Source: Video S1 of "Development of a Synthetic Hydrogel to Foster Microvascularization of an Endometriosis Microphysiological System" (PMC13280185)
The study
The authors mix human endothelial cells and supporting fibroblasts into a peptide-modified, cell-degradable polyethylene glycol hydrogel, inject it into the central channel of a microfluidic device, and test how gel, cell and flow conditions affect the networks the cells form over about a week.

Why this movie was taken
It accompanies the cultures of umbilical vein endothelial cells (HUVECs) and unlabelled human lung fibroblasts kept in a serpentine-loop device, with pumped medium (1 µL/s) and a pressure difference across the gel. Green is GFP in the endothelial cells. Red is most likely the 1.0 µm fluorescent microbeads added to the medium reservoir and circulated for at least an hour on the final day (between day 7 and day 10); the colour key is not given. Single panel; no clock or scale bar is visible in the two frames seen, and frame interval and scale are not stated.

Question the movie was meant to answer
Where are the beads relative to the green networks, and do they move, and if so how?

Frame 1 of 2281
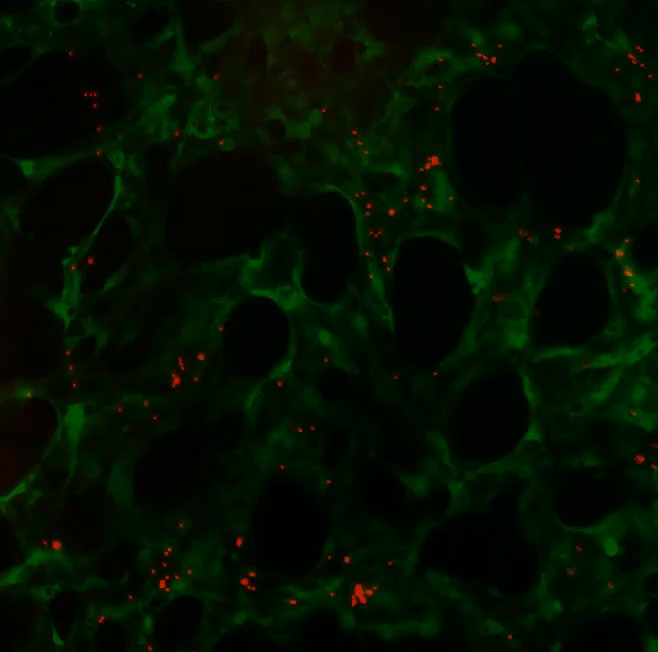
Human endothelial cells have built an interconnected network through this degradable gel, and the circulated beads are about to test whether it has open, perfused lumens. In similar cultures, endothelial cells grip adhesive peptides, cut the matrix with proteases, join into cords and hollow them into tubes; fibroblasts support this with growth factors and matrix, and may lie unseen here because they are unlabelled. Medium driven by the pressure difference should then run through any tubes connected to the side channels. Intact polyethylene glycol gel normally has a mesh far too fine for 1 µm beads, so beads moving along branches would indicate open paths, whereas trapped beads would mark dead ends, adhesion or uptake by cells.

At this point the GFP-positive endothelium forms broad, merging branches around rounded GFP-free islands, some edged by brighter, thin strands of cells. The islands are probably gel and fibroblasts between vessels, although one image cannot exclude cavities. Most of the presumed beads, single or clumped, overlie the endothelial branches, and the islands are nearly empty apart from a few beads. That distribution suggests delivery through the network, but overlap does not prove that beads are inside lumens, and a single frame cannot show flow.

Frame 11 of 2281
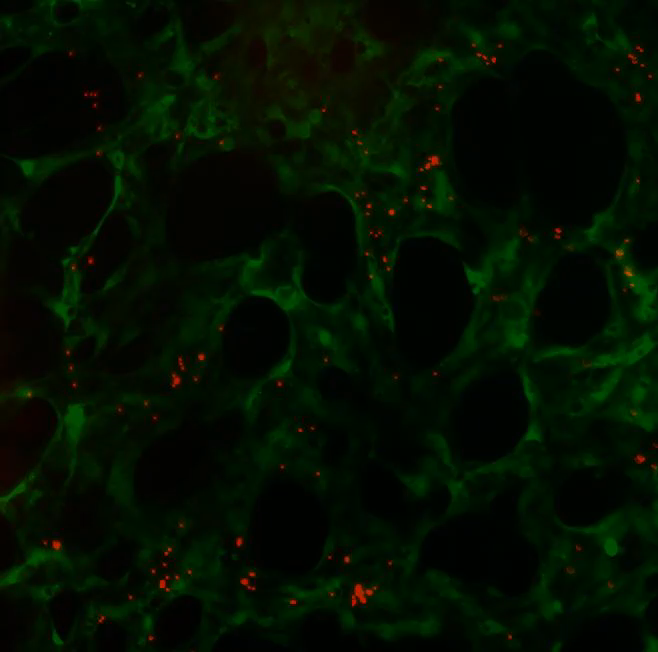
Medium is probably moving along at least two paths in the endothelial network, because two single beads shift while their neighbours stay put. One slides along the branch bordering a GFP-free island, and the other moves beside a smaller island at the edge of the field. Both drift steadily in broadly similar directions, which fits flow better than random jiggling. Both also cover most of their distance early and then nearly stop. Slowing together in separate branches suggests a shared drop in driving pressure, perhaps from the pump, although each could instead be catching on a wall.

Nearly all other beads, including every large clump, keep their places, so they are probably stuck to endothelium or matrix, lodged in dead ends or taken up by cells. Because these neighbours do not stir, movement of the whole tissue is not carrying the two beads. The GFP pattern does not change at all, but a single still image shown under the moving beads would look the same, so it is weak evidence about the cells. The two paths support open channels, but do not show that endothelium encloses them.

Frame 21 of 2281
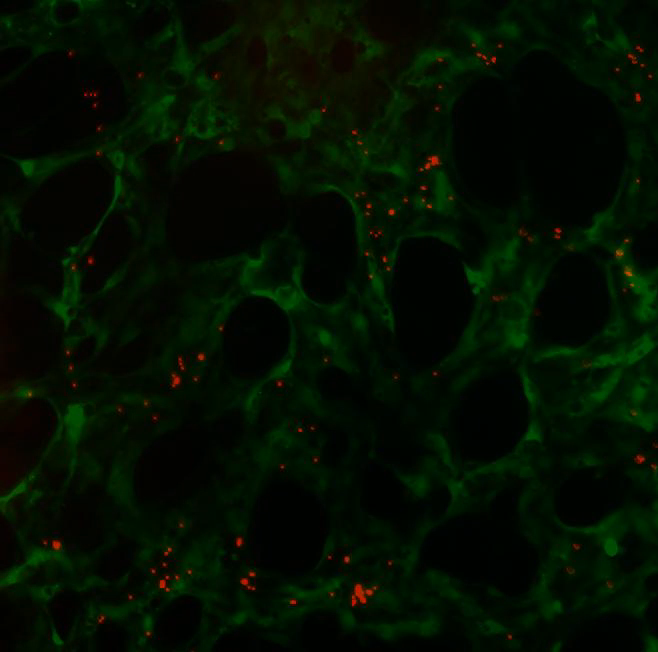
Medium probably still moves slowly along both paths, because the same two beads keep heading in their earlier direction. The bead that had been skirting the GFP-free island now leaves its border at a nearly constant pace, crossing faint endothelial signal toward a stationary bead pair. The other, beside the small island, advances less than half as far, mostly early on. A lasting shared fall in pressure, suggested earlier, now looks unlikely, since one bead resumes while the other nearly stalls.

Local differences explain this better: the slower bead may lie in a higher-resistance branch, or nearer a wall, where flow is slowest and adhesion most likely. Steady one-way travel argues against diffusion, although slow carriage by an unseen fibroblast cannot be excluded.

Almost all other beads stay put, so most deposited beads are probably held rather than in transit. Enclosed lumens remain unproven, and without a frame interval or scale the speed is unknown.

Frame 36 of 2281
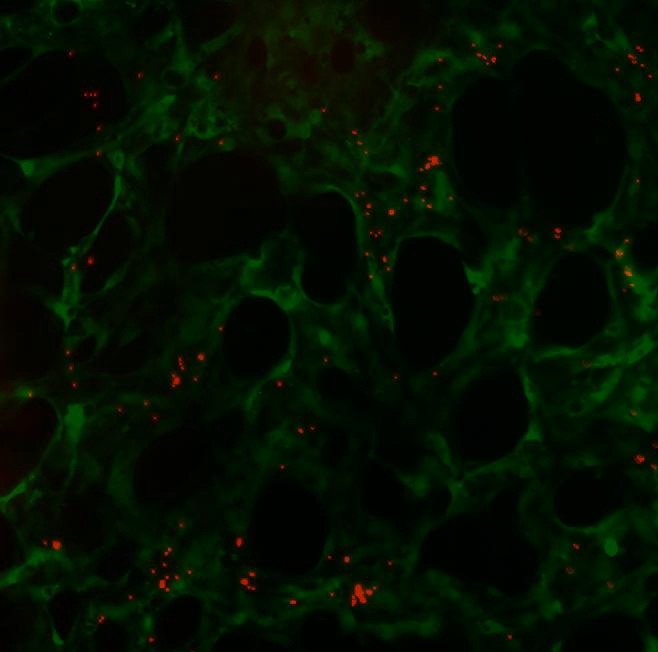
The endothelial network still carries at least one bead along a clear path, which now ends at a resting bead. The single bead that left the island border crosses faintly GFP-positive endothelium in unequal steps along a bent course, without an overall slowing, until it overlaps one member of the stationary pair. It may be catching where earlier beads stuck, for example at a narrowing, a branch point or an adhesive wall, which is how clumps could build up bead by bead. It could equally be passing above or below that bead, and its undiminished pace on arrival suits that better.

The bead beside the small island slips back by about its own width, in nearly the opposite direction, so the earlier "broadly similar directions" no longer holds. A looped network can carry opposing local flows, but a bead loosely tethered to a wall or cell could also swing back and forth. Slow, curved, independent tracks leave transport by moving cells, including unseen fibroblasts, a serious alternative. Almost all other beads stay put.

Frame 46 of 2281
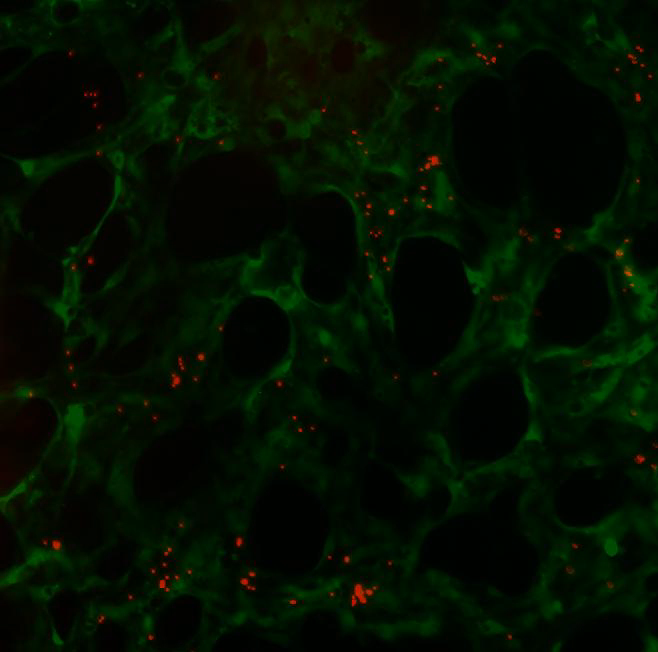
The bead that reached the resting pair was not lastingly captured. A single bead separates from the overlapped member and travels on through faintly GFP-positive endothelium, slowing only moderately as it goes. This weakens the earlier idea that it was joining a growing clump. It may have passed above or below the resident bead, or stuck only briefly; because the beads look identical, the departing one could even be the resident.

Changes of pace could come from brief wall contacts within a weak, uneven flow, or from passage through tight and wide stretches of lumen. The same pattern also suits a bead carried by a migrating endothelial cell or unseen fibroblast, since cells often move in steps. The bead beside the small island creeps only slightly, so the larger movement is local rather than a surge through the whole network. The neighbouring beads hold still, which rules out movement of the whole tissue but leaves lumen flow unproven.

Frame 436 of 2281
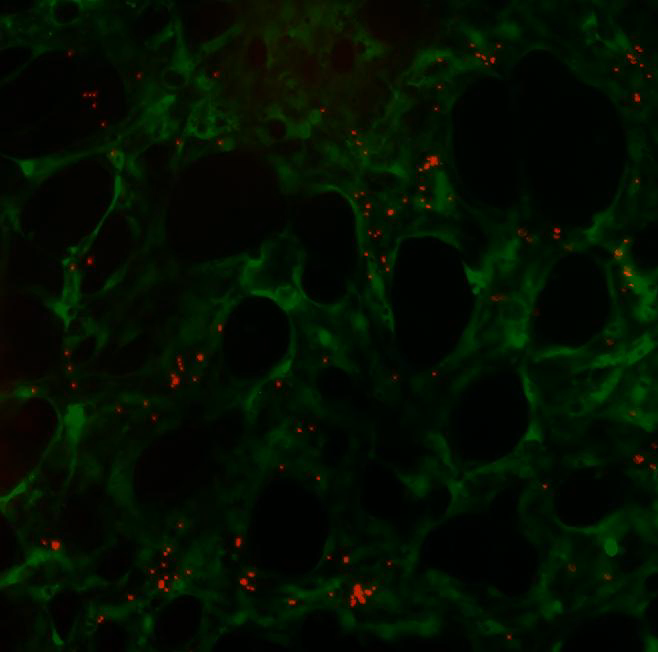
The network probably still carries a slow, one-way flow of medium, because a second bead follows the first one's path and the first can be traced onward. The newcomer entered at the lower edge of the field and crossed GFP-positive endothelium past the large lower clump. It now rounds the lower GFP-free island toward the resting pair, nearly on the first traveller's track. Its steps are unequal, slowing midway along the border and then quickening, as if drag, wall contact or uneven lumen width acts on each bead separately.

The first traveller left the pair and reached the border of the round island above. It then crept around the left side at about a fifth of its earlier speed, until it overlapped a bead resting there. The slowing on entering this border suggests a side path with weaker flow, or more wall contact. It may be caught or only passing over, as happened before.

Near the right-hand edge, another bead rounds a different island in the same general direction, so transport is not confined to one lane. The large clumps hold their places. A reused track makes chance carriage by separate migrating cells less likely, although cells could share a route. The unchanged GFP cannot settle this if it is a still image, and enclosed lumens remain unproven.

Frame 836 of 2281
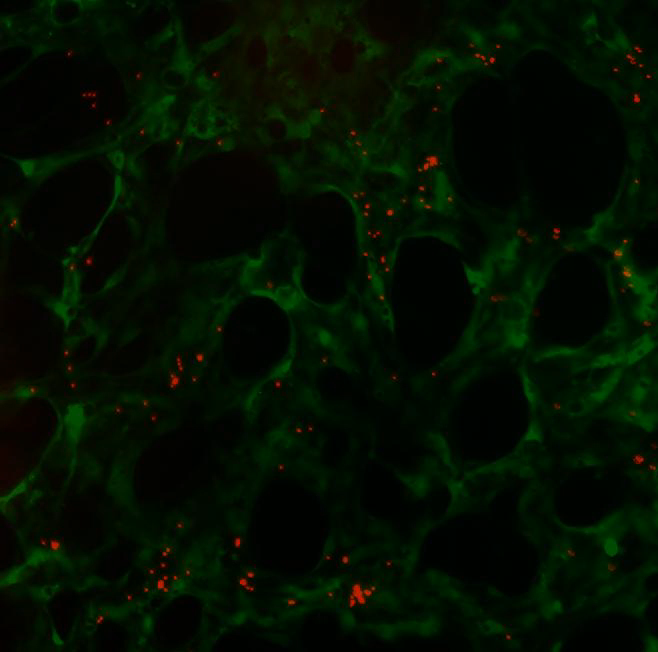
Flow through the network probably divides around the round island, because two beads that came up the same path take opposite sides of it. The second traveller overlaps the resting pair, leaves it, touches another resting bead at the island's lower border and then runs up the right side. It crosses the endothelium above and now lies at the mouth of the narrow bridge between two tall islands. The first traveller slips past the bead it had overlapped and creeps up the left side and over the top, about three times more slowly. The left route probably has weaker flow or more wall contact. This is the second bead to pass the pair without lasting capture.

A bead near the right-hand edge and another near the upper left-hand islands also advance in the same general direction. One extra bead has joined the loose cluster in the lower endothelium. It rested against a held bead, moved on and now barely moves, so it may be stuck, lodged or taken up. Deposits may therefore grow one bead at a time.

Held beads have slid together by about a quarter of a bead width while the GFP pattern has not followed. The GFP layer is therefore probably a still image, and cannot show whether the endothelium remodels. Enclosed lumens remain unproven.

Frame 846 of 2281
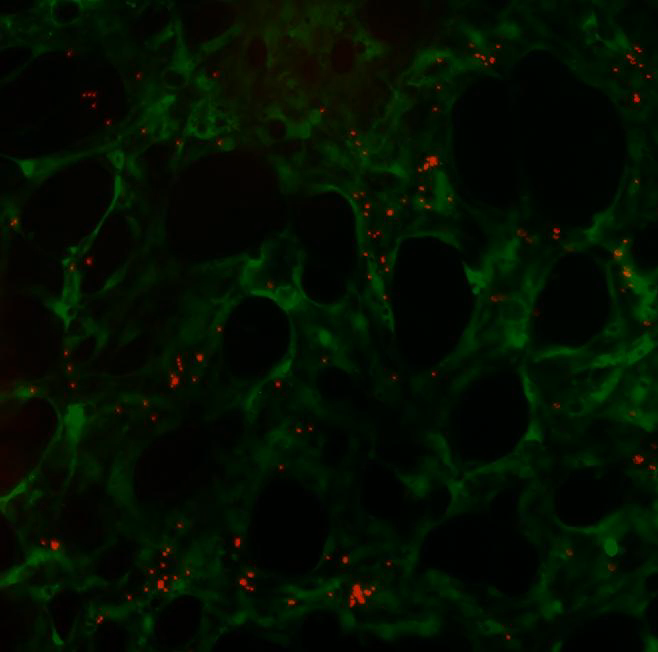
The network is almost at rest over this short stretch: nearly all beads, including every large clump, hold their places, so most remain stuck, lodged or taken up by cells. Two single beads creep by about half their own width. One is the bead that had come around the round island to the mouth of the narrow endothelial bridge, where it edges sideways toward the border of the larger tall island. The other, on a strand below the upper island, shifts slightly. A momentary brightening of every bead together with the background is a recording change, not an arrival of beads.

The bead at the bridge moves across the passage rather than along it, past neighbours that do not stir, so strong flow straight through that bridge is unlikely. It may be following the curve of a wall in weak flow, rolling or tugging on it, or riding on a cell. Such small shifts cannot separate these. Beads elsewhere that have been creeping are too slow to show a change over so few frames, so this pause says little about whether flow has stopped.

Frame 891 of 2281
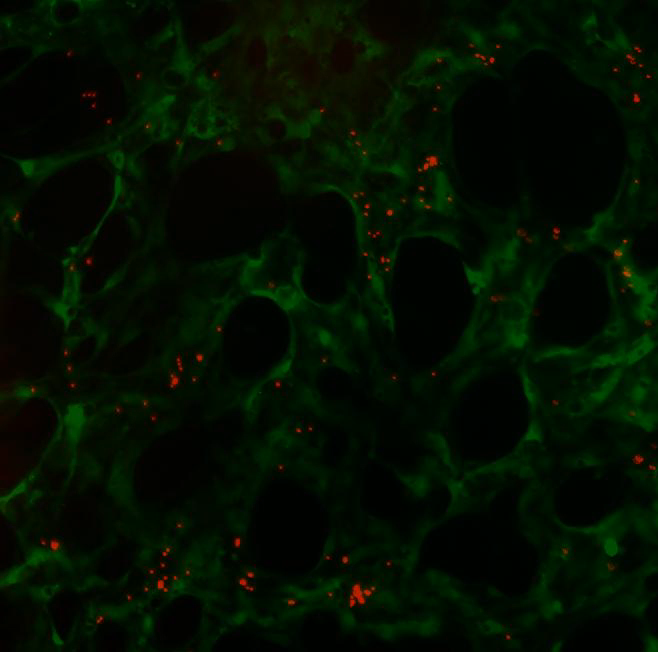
The narrow bridge between the tall islands carries its loose bead upward, so the passage is probably open. The bead follows the border of the larger island, turns up along it, passes one resting bead and comes to lie beside another farther up, covering about eight of its own widths. The sideways movement seen before was therefore the start of a curved course along the island's edge. Slow flow along a wall explains this simply, because the resting beads it passes do not stir. A cell crawling along the same border would look similar.

Three other beads creep by about their own width: two on GFP-positive strands near the left-hand islands, and one near the lower right-hand edge. Their directions differ in detail, but all head toward the same upper side of the field as the bead in the bridge. Such small steps suit slow flow or slight cell movement equally well. The large clumps keep their places, so most beads are still held, and enclosed lumens are not shown.

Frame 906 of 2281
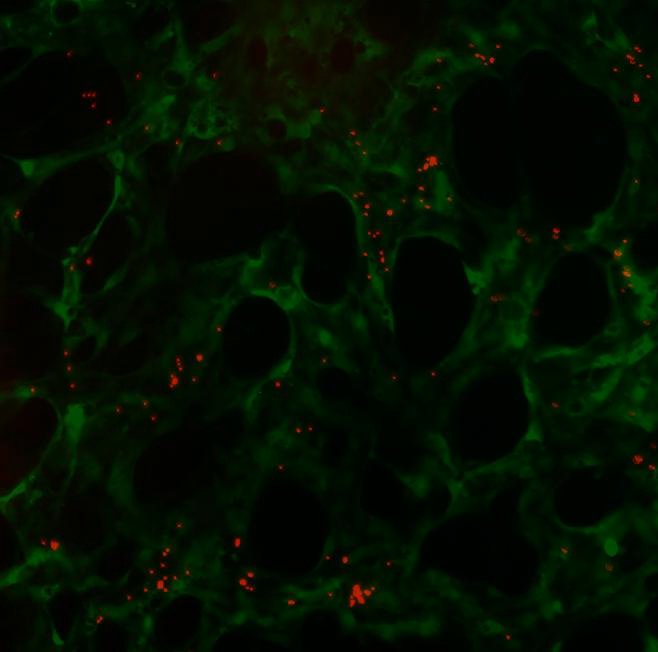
The one change that stands out is again in the narrow endothelial bridge between the two tall GFP-free islands. There, the companion bead that lay beside a resting bead now sits just beyond it, having shifted by little more than its own width. This continues its course up the passage and strengthens the idea of travel along it, though identical beads could have swapped roles while touching.

Slipping past a resident bead that stays put suggests the resident is held while its neighbour is loosely attached, probably rolling along a wall in weak flow. Slow carriage on or inside a cell would look the same.

Beads elsewhere, including the lower clusters, hold their places. The two left-hand beads show no clear movement, but at their earlier pace they would have shifted by less than half their width, so this short interval does not show that flow around them has stopped.

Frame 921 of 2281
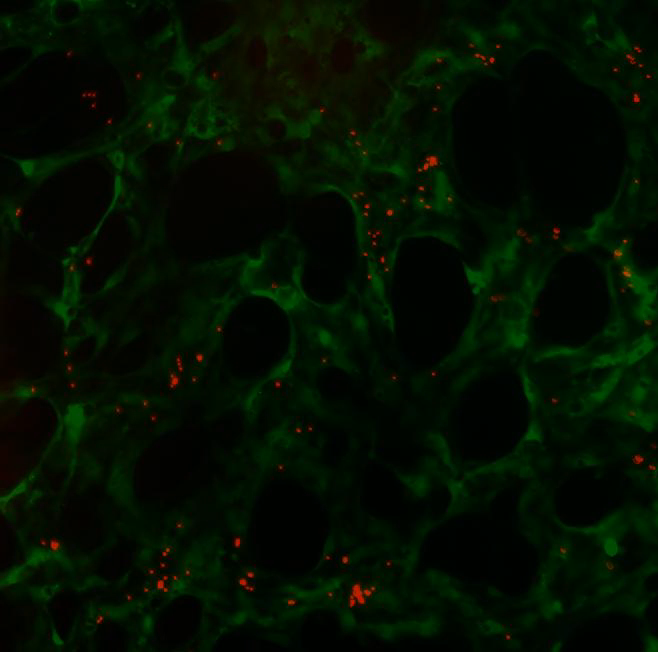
The narrow endothelial bridge between the two tall GFP-free islands is still carrying its loosely held bead. The bead leaves the resident it had slipped past and moves on up the bridge by about two of its own widths, mostly early in the interval. It then slows just below a trio of resting beads. This further step in the same general direction, past a resident that stays put, makes travel along the passage more convincing than the sideways shuffling first described.

The sequence of advance and near-stop probably reflects a weak flow pushing a bead that rolls or catches on the wall. The trio may mark a sticky or narrow stretch where beads collect, but no capture is shown yet. A cell carrying the bead in steps would look similar.

On an upper strand between the left-hand islands, another bead creeps by less than its width. The large clumps hold still, so most beads remain held and enclosed lumens unproven.

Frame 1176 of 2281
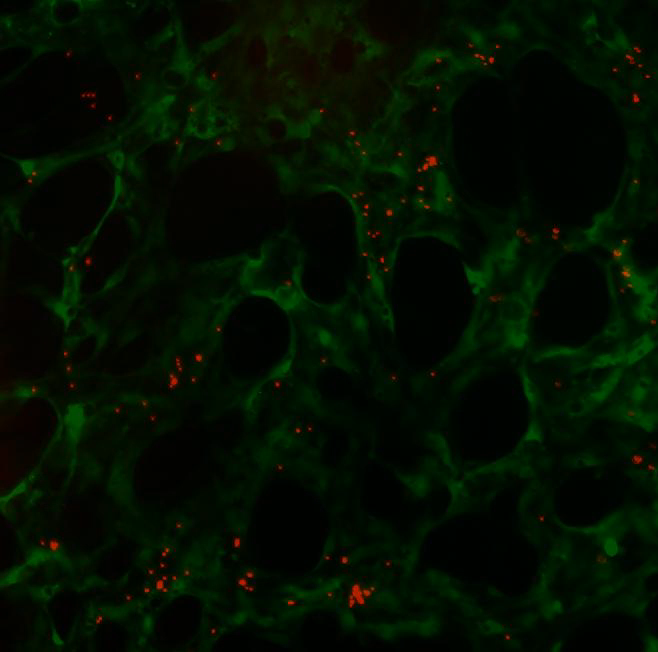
The bridge is open at its upper end, because its loose bead passes right through. The bead skirts the trio, which stays behind, then climbs between other resting beads and crosses the endothelium toward the large upper clump, where it now lies. A place with held beads need not trap the next arrival, so the trio more likely marks sticky spots at the side of an open path than a blockage.

On the round island, the first traveller still creeps over the top, far behind the second bead, which took the other side. At the left edge, two close beads have moved up the island border in single file, one slightly ahead. Moving in file, they may share a slow flow, although one cell could hold both. Beads near the right-hand edge and on an upper left-hand strand also advance, and a third newcomer enters at the lower edge of the field, where the second had come in.

Every bead with clear travel heads toward the same upper side of the field, at different speeds. A shared pressure drop across branches of unequal resistance would do this, whereas independently crawling cells should scatter. The large deposits remain held, and enclosed lumens are still not shown.

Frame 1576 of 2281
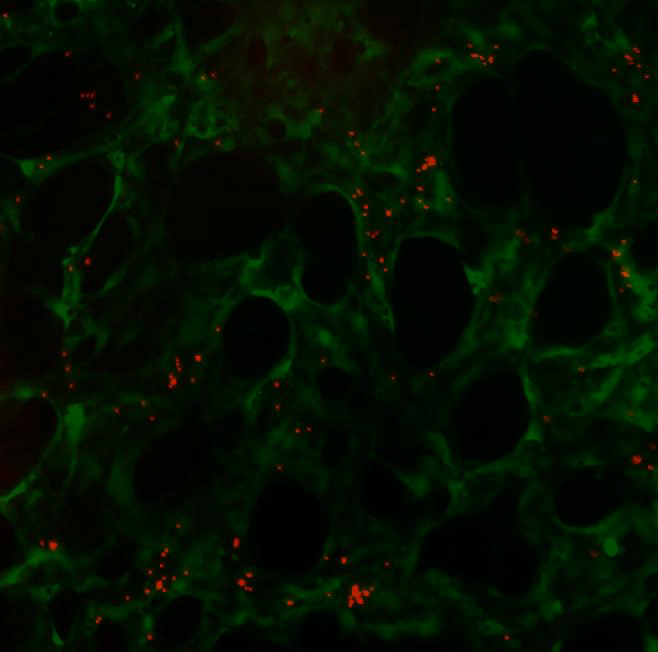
The network probably keeps lasting routes open, because a third bead now repeats the second one's course from the lower edge of the field. It passes the resting pair, overlapping the left member partway, then heads for the border of the round island above. The first traveller has meanwhile rounded the island by its slow left side and rejoined the path of the second. It climbs the bridge past the trio and slows beside two resting beads at the top. Paths that split around an island and rejoin are what a looped vessel network should provide.

The second traveller goes on past the large upper clump and up the edge of the largest island. There it joins a row of resting beads and is no longer seen moving, while the row keeps about one bead's worth of extra signal. Deposits can therefore grow by capture of single beads, perhaps by adhesion or lodging in a narrow segment.

Repeated one-way use by separate beads favours weak flow over chance carriage by migrating cells, although cells could share tracks. The close pair at the left edge has moved farther and its gap has widened, so the two are probably not stuck together. Enclosed lumens remain unproven.

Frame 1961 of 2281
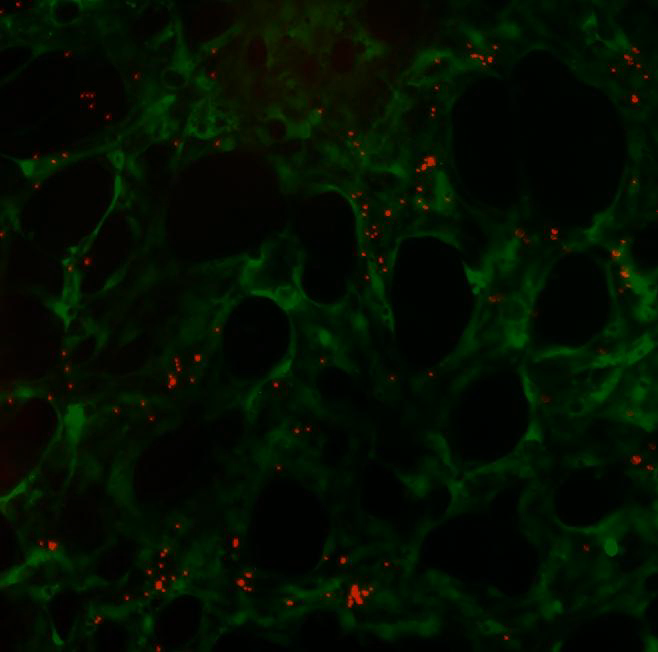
The network captures one traveller while passing another along, so the same route both transports and collects beads. The first traveller leaves the two resting beads at the top of the bridge, passes the upper clump and stops beside a single bead near the edge of the largest island. The two stay together for the rest of the interval, as expected if wall adhesion or a narrowing holds beads there. The third traveller takes the quick right side of the round island, as the second did, climbs the bridge and now lies against the trio. It needs about 200 frames to round the island, whereas the first needed nearly seven times as long on the left side.

The endothelium along the upper left-hand island probably supports a shared, very slow drift, because separate beads follow its border in a similar direction. The close pair has moved farther with its spacing nearly kept, and later single beads follow the same edge. A creeping sheet of unseen fibroblasts could carry them all, but successive entries along one border suit flow better. In the latest stretch they creep by less than their own width, so any flow here is faint.

New single beads still appear at the left-hand edge while the large clumps stay fixed. Enclosed lumens are still unproven.

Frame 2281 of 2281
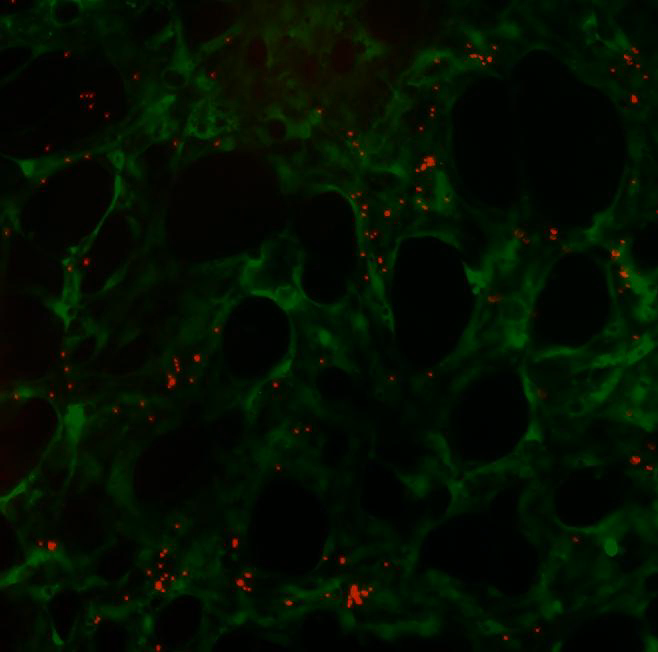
The endothelium around the left-hand islands probably still carries slow flow: about six beads along several borders have advanced in a broadly similar direction, by different amounts. The close pair has spread apart as its leader moved farther, so the two are not joined or held as a unit. Unequal speeds suit beads on separate streamlines or with different wall contact, though crawling fibroblasts could still spread them. Lately they barely creep.

The third traveller has left the trio, climbed out of the bridge and crossed the endothelium, and now lies beyond the large upper clump, on the route of the two before it. The first traveller still sits beside its resting neighbour near the largest island, so this looks like lasting capture. In the lower endothelium, the bead that had joined the loose cluster creeps into its main clump and can no longer be separated from it. A single bead later emerges on the clump's far side, which could be the same bead passing through or another one released.

The other large clumps remain fixed. Overall, a few beads travel slowly along GFP-positive paths around the islands, some are captured on the way, and most are held. That supports weak perfusion along lasting routes, but enclosed lumens are not demonstrated.

